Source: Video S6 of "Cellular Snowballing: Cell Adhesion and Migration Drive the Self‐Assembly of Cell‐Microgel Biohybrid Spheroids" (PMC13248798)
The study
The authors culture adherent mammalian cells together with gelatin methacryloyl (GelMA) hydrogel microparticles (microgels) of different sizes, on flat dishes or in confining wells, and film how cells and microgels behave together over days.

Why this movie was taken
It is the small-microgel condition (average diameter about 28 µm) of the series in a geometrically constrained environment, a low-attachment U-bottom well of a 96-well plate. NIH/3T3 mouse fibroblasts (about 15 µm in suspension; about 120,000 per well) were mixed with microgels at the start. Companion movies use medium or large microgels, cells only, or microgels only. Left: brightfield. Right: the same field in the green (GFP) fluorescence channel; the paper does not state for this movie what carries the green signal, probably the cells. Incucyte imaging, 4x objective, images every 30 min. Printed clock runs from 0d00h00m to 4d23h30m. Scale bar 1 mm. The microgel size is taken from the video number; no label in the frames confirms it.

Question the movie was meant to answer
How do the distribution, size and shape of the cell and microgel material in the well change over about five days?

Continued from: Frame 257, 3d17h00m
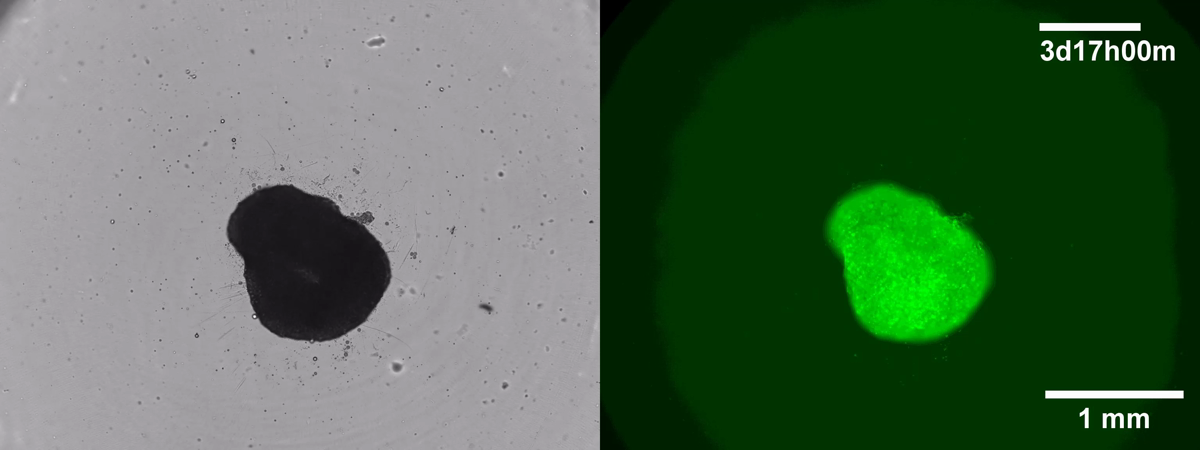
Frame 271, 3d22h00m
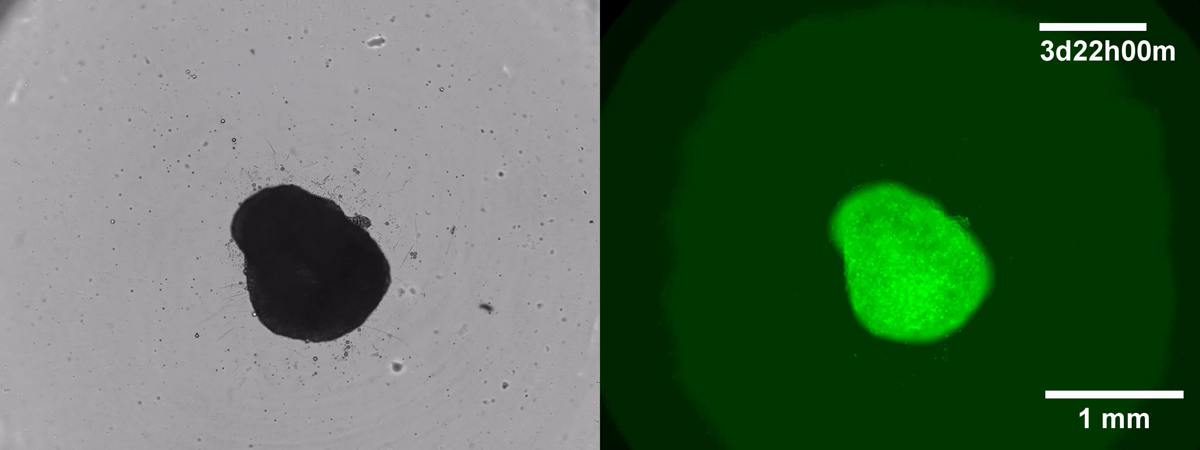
The fibroblasts have all but closed the last translucent part of the tissue while the outer body retreats only slightly, losing about 1% of its area. The central slit shrinks gradually to a barely visible spot. Cells and microgels drawn together under residual actomyosin tension are the likeliest source; division and matrix deposition remain possible.

The smaller upper lobe pulls in by 0.02 to 0.03 mm on its free side, mostly near the end, making the flank concavity slightly shallower. That could be slow rounding under tension, or a local grip on the well giving way, but it is too small and brief to call a trend.

The clump of probable microgels swings on its attachment. It stands out from the upper flank from about 3d17h30m, with sharply outlined units, and then folds back within about an hour near 3d20h to lie against the margin. A tether of cells pulling on one side of a loosely held clump would do this. Its bright points fade while it stands out and return when it lies flat, so that change more likely reflects focus than fibroblasts leaving and colonising it.

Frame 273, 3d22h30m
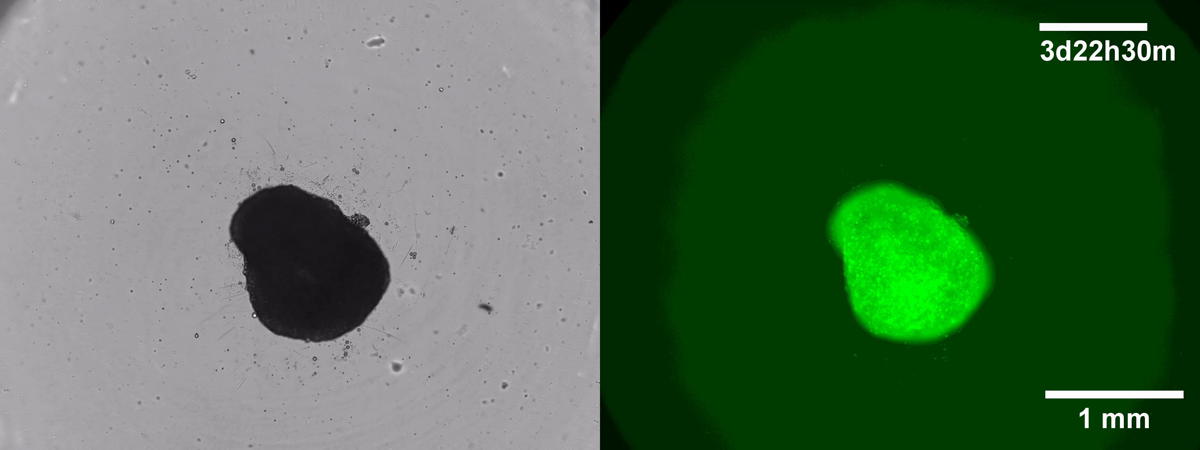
The fibroblast tissue does not visibly change over this half hour. It stays just under 1.2 mm across, the upper lobe and flank concavity hold their positions, the central translucent spot is still barely visible, and the clump of probable microgels still lies as a bump on the upper flank. The lobe's small inward movement has therefore not continued, so it was a brief adjustment rather than the start of steady rounding.

The cell signal jumps in a single step while outline and opacity stay the same. New cells or reporter protein would be expected to build up over hours, and the cell-free well brightens in the same proportion, by 7 to 9%, so a rescaling of the displayed fluorescence is the likeliest cause. The resemblance to the earlier sudden rise near 3d12h strengthens the case for not reading that one as growth either.

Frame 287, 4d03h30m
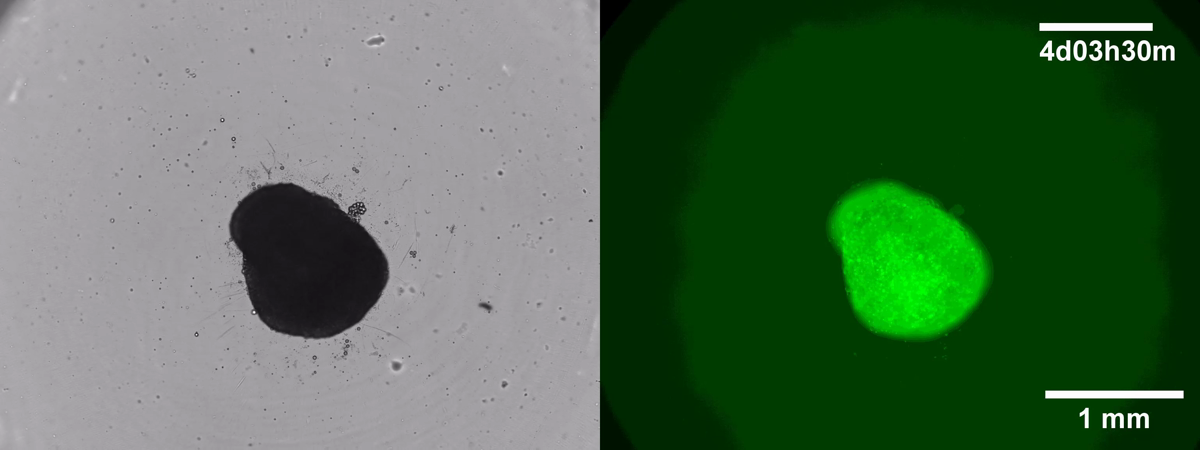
The fibroblasts draw the main body in by a further 1.5% of its area, leaving it about 1.15 mm across; the lower margin retreats by 0.01 to 0.02 mm and the flank concavity is only marginally shallower. The last translucent spot at the centre is no longer visible, so the tissue now looks opaque throughout. Slow local packing of cells and microgels is the likeliest cause, with matrix deposition possible.

The clump on the upper flank swings out again, about 0.08 mm along and away from the margin, mostly in the first two hours, then holds its new position. Its rounded units become easier to see, which fits a cluster of probable microgels pivoting on a remaining attachment, perhaps after a cell contact gave way. Its bright points vanish as it swings, leaving only faint, diffuse signal, as in its earlier outward swing, so a tilt out of focus is likelier than cells leaving. Its attachment is reversible rather than progressing toward fusion.

The body's cell signal fades gradually without loss of area while the empty well keeps its level, so bleaching or weaker reporter signal is likelier than cell loss.

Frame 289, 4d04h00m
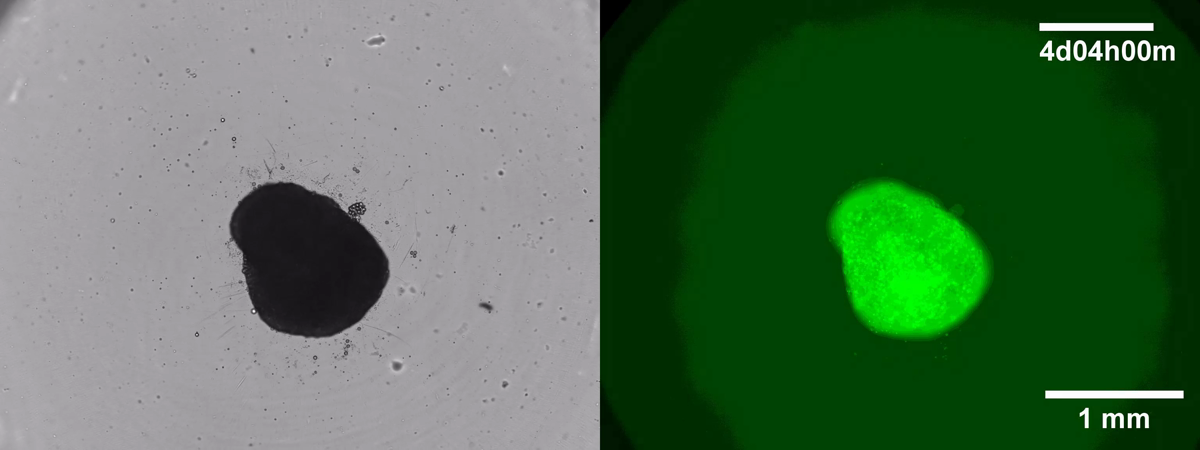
The fibroblast tissue shows no visible change in size or shape over this half hour. It stays about 1.15 mm across and opaque throughout, with the flank concavity intact, as expected if contractile tension is now nearly balanced by packed microgels and matrix. The clump of probable microgels also keeps its new position beside the upper flank, so its earlier shift was a limited displacement rather than the start of steady detachment.

The cell signal rises in one step, by about 8%, and the cell-free well brightens with it by about 11%. Fibroblasts could not divide or make enough new reporter protein to do this in 30 minutes, so a rescaling of the displayed fluorescence is the likelier cause. The lower part gains most because it was already the strongest emitter, with more labelled cells stacked or facing the objective there; the step itself is not evidence of growth.

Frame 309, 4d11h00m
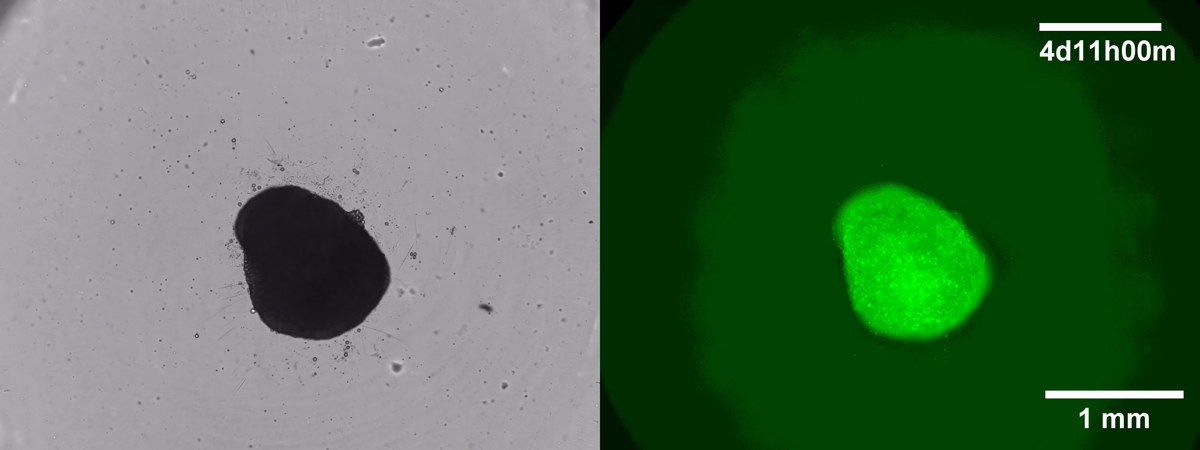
The fibroblasts pull the probable microgel clump back against the upper flank while the main body comes close to mechanical balance, losing less than 1% of its area in seven hours. The clump moves about 0.07 mm inward, mostly between 4d05h and 4d08h30m, and then sits as a bump on the margin, largely losing the gap that had separated it. Loose particles nearby stay put, so traction through a surviving cell attachment explains this better than sliding down the well floor. The clump's rounded outline shows that fusion is still incomplete.

The tissue now rounds up at nearly constant area. The upper lobe's free side and tip draw in by 0.02 to 0.03 mm, the opposite margin moves outward slightly, and the flank concavity loses about a third of its depth, from roughly 0.04 to 0.03 mm. Tension that redistributes cells and microgels, rather than further compaction, would do this.

The cell signal fades gradually, while the empty well keeps its level and tissue area is nearly constant, so bleaching or weaker reporter signal is likelier than cell loss.

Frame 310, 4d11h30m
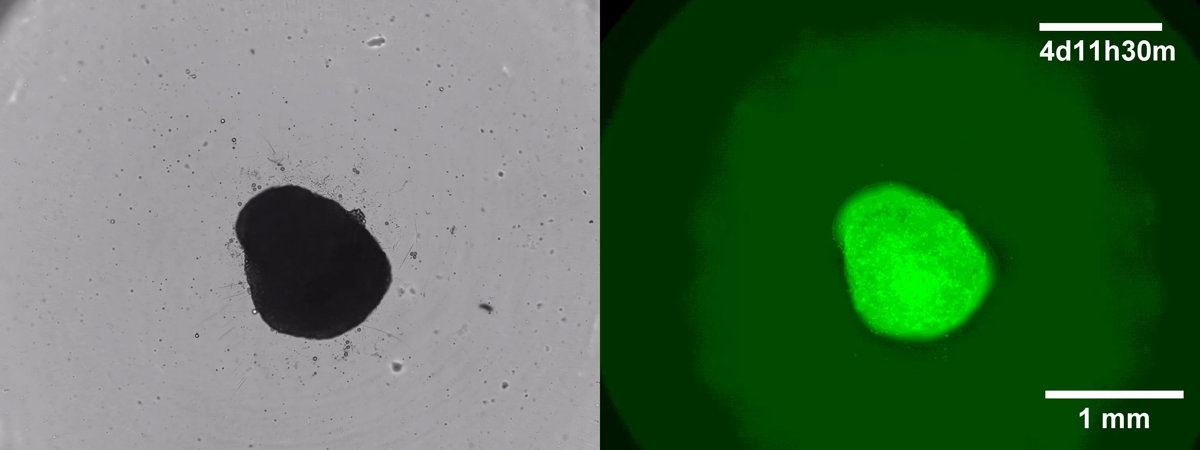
The fibroblast tissue does not visibly change size or shape over this half hour: it stays just under 1.15 mm across and opaque, with a shallow flank concavity. The clump of probable microgels remains seated as a bump on the upper flank, so the attachment that drew it back is holding, but its distinct outline shows that the body has not yet absorbed it.

The cell signal jumps again by about 9% across the whole body, and in its broad lower part cell-sized points merge into a bright, nearly uniform area. The cell-free well brightens at the same moment by about 10%, and fibroblasts could not divide or build up that much reporter within 30 minutes, so a rescaling of the displayed fluorescence is the likelier cause. The jump cancels the display change but not the slow fade before it: relative to the empty well, the cells have become dimmer, as bleaching or falling reporter signal would give.

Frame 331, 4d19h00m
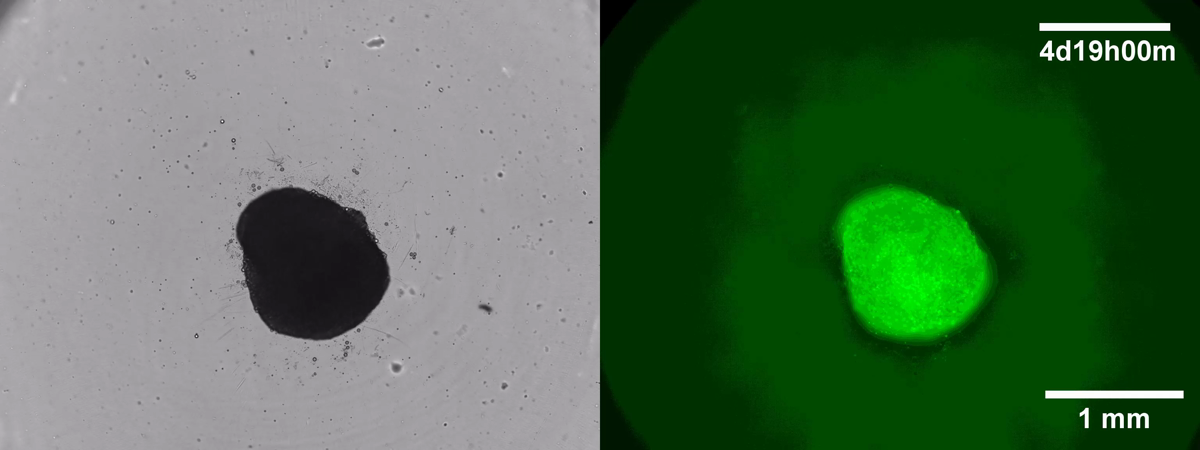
The fibroblasts draw the probable microgel clump into the upper flank while the main body holds its area. The projecting, rounded bump flattens mostly between 4d12h30m and 4d15h30m, then persists as a low shoulder whose units are hard to tell from the margin. Cell adhesion and short-range traction probably spread and embed it, so the attachment that once slackened now leads to partial fusion. A small bright point at the shoulder late on could be a fibroblast at the junction, but earlier points there came and went.

The tissue also keeps rounding slowly. The upper lobe's free side draws in by about 0.02 mm while the flank with the shoulder spreads outward, and the concavity shallows slightly, leaving the body about 1.1 mm across. Residual tension is therefore reshaping the edge rather than compacting the whole tissue.

The cell signal fades by about 8% and single cell-sized points re-emerge, while the empty well dims by less than 1%. The fading thus belongs to the cells, and with no loss of area bleaching or weaker reporter signal is likelier than cell loss.

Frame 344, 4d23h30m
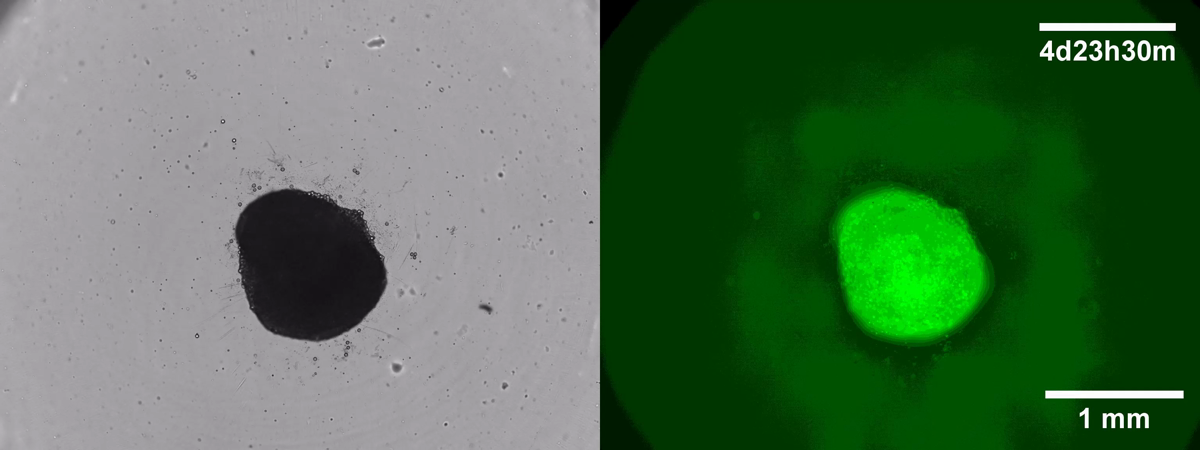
The fibroblast tissue continues its slow rounding while keeping the same area, now about 1.1 mm across. The flank concavity shallows from about 0.025 to 0.015 mm and is barely visible. After 4d21h the whole body also shifts by about 0.02 mm toward that flank, so most of the apparent advance there and the matching retreat of the opposite margin is movement, not reshaping. Tension redistributing cells and microgels would explain the gentle rounding, and an uneven hold on the floor could explain the shift. The notch was not permanently locked in.

The upper-flank shoulder stays attached, but rounded units stand out again along it and farther up the margin, and its bright point is lost. These probable microgels are still only partly covered, so fusion there is incomplete, and that point remains weak evidence for a fibroblast at the junction.

Cell signal steps up at 4d19h30m in proportion with the well background, then partly fades, again unlike growth.

Over five days, cells and microgels went from a loose 3.5 mm patch to one compact, opaque body, with most of the narrowing in the first day.

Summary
The fibroblasts probably grip GelMA microgels and one another through integrins and cadherins, then pull with actomyosin, turning a loose mixture into one tissue-like body. At time zero the material forms a ragged patch about 3.5 mm wide. It shrinks to 2.3 mm within two hours and 1.7 mm by 0d15h, too fast for division to explain. In companion wells, microgels alone stay spread out and cells alone clump within hours, so cells do the gathering. A thick rim forms, beads of material fuse with it, and gaps in the thin sheet close by about 2d06h.

Compaction then slows smoothly rather than stopping: area loss falls from about 2% per hour on the first day to 0.8% at 2d16h and under 0.1% after 4d04h, probably as packed microgels and matrix come to balance contraction. The centre looks opaque by 4d03h30m. The body then rounds at nearly constant area. A small clump, probably of microgels, swings out and back on the upper flank and partly fuses by 4d19h. Stepwise brightening scales with the empty well and is probably display rescaling; between steps the cells fade relative to the well, so the signal does not report growth.

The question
The movie answers this clearly for projected distribution, size and outline, but only partly for three-dimensional shape. Dispersed material gathers into one body with a few loose particles outside. Its width falls from about 3.5 mm (0d00h00m, where the field cuts off part of the patch) to 1.7 mm (0d15h00m), 1.2 mm (2d16h00m) and 1.1 mm (4d23h30m). Between the last two its area falls from about 1.09 to 0.93 mm². Its outline goes from ragged to lobed with a flank notch, grows more elongated until about 3d12h (long to short axis 1.16 to 1.27), then becomes compact and nearly round (1.15). The translucent centre is lost by 4d03h30m. Height and internal cell–microgel arrangement are not visible, and this movie alone cannot show an effect of microgel size.

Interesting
1. The margin stops retreating at about the time the thin centre becomes opaque (near 4d04h). The centre may be the last slack the rim can draw on, after which packed microgels bear the load. The shared timing is well supported, the cause is not. Light-sheet imaging of separately labelled cells and microgels, with blebbistatin or a proliferation blocker added at 2d16h, would help test this.

2. The probable microgel clump swings out near 3d17h30m, back near 3d20h, out again from 3d23h and back by 4d08h30m before partly fusing, suggesting a reversible tether. The movement is clear; cell traction is a moderately confident guess. High-magnification imaging of membrane and actin labels, with laser cutting of any tether, could test it.

3. The body first elongates as it shrinks, then rounds with no further loss of area, its notch shallowing gradually from about 3d17h. Contraction may dominate early and surface tension late. The shape change is measured, the mechanism is a guess. Adding a myosin inhibitor before and after 4d04h could separate the two. The hairlike lines around the body stay fixed on the floor, so they are probably marks or residue and give no evidence of grip.

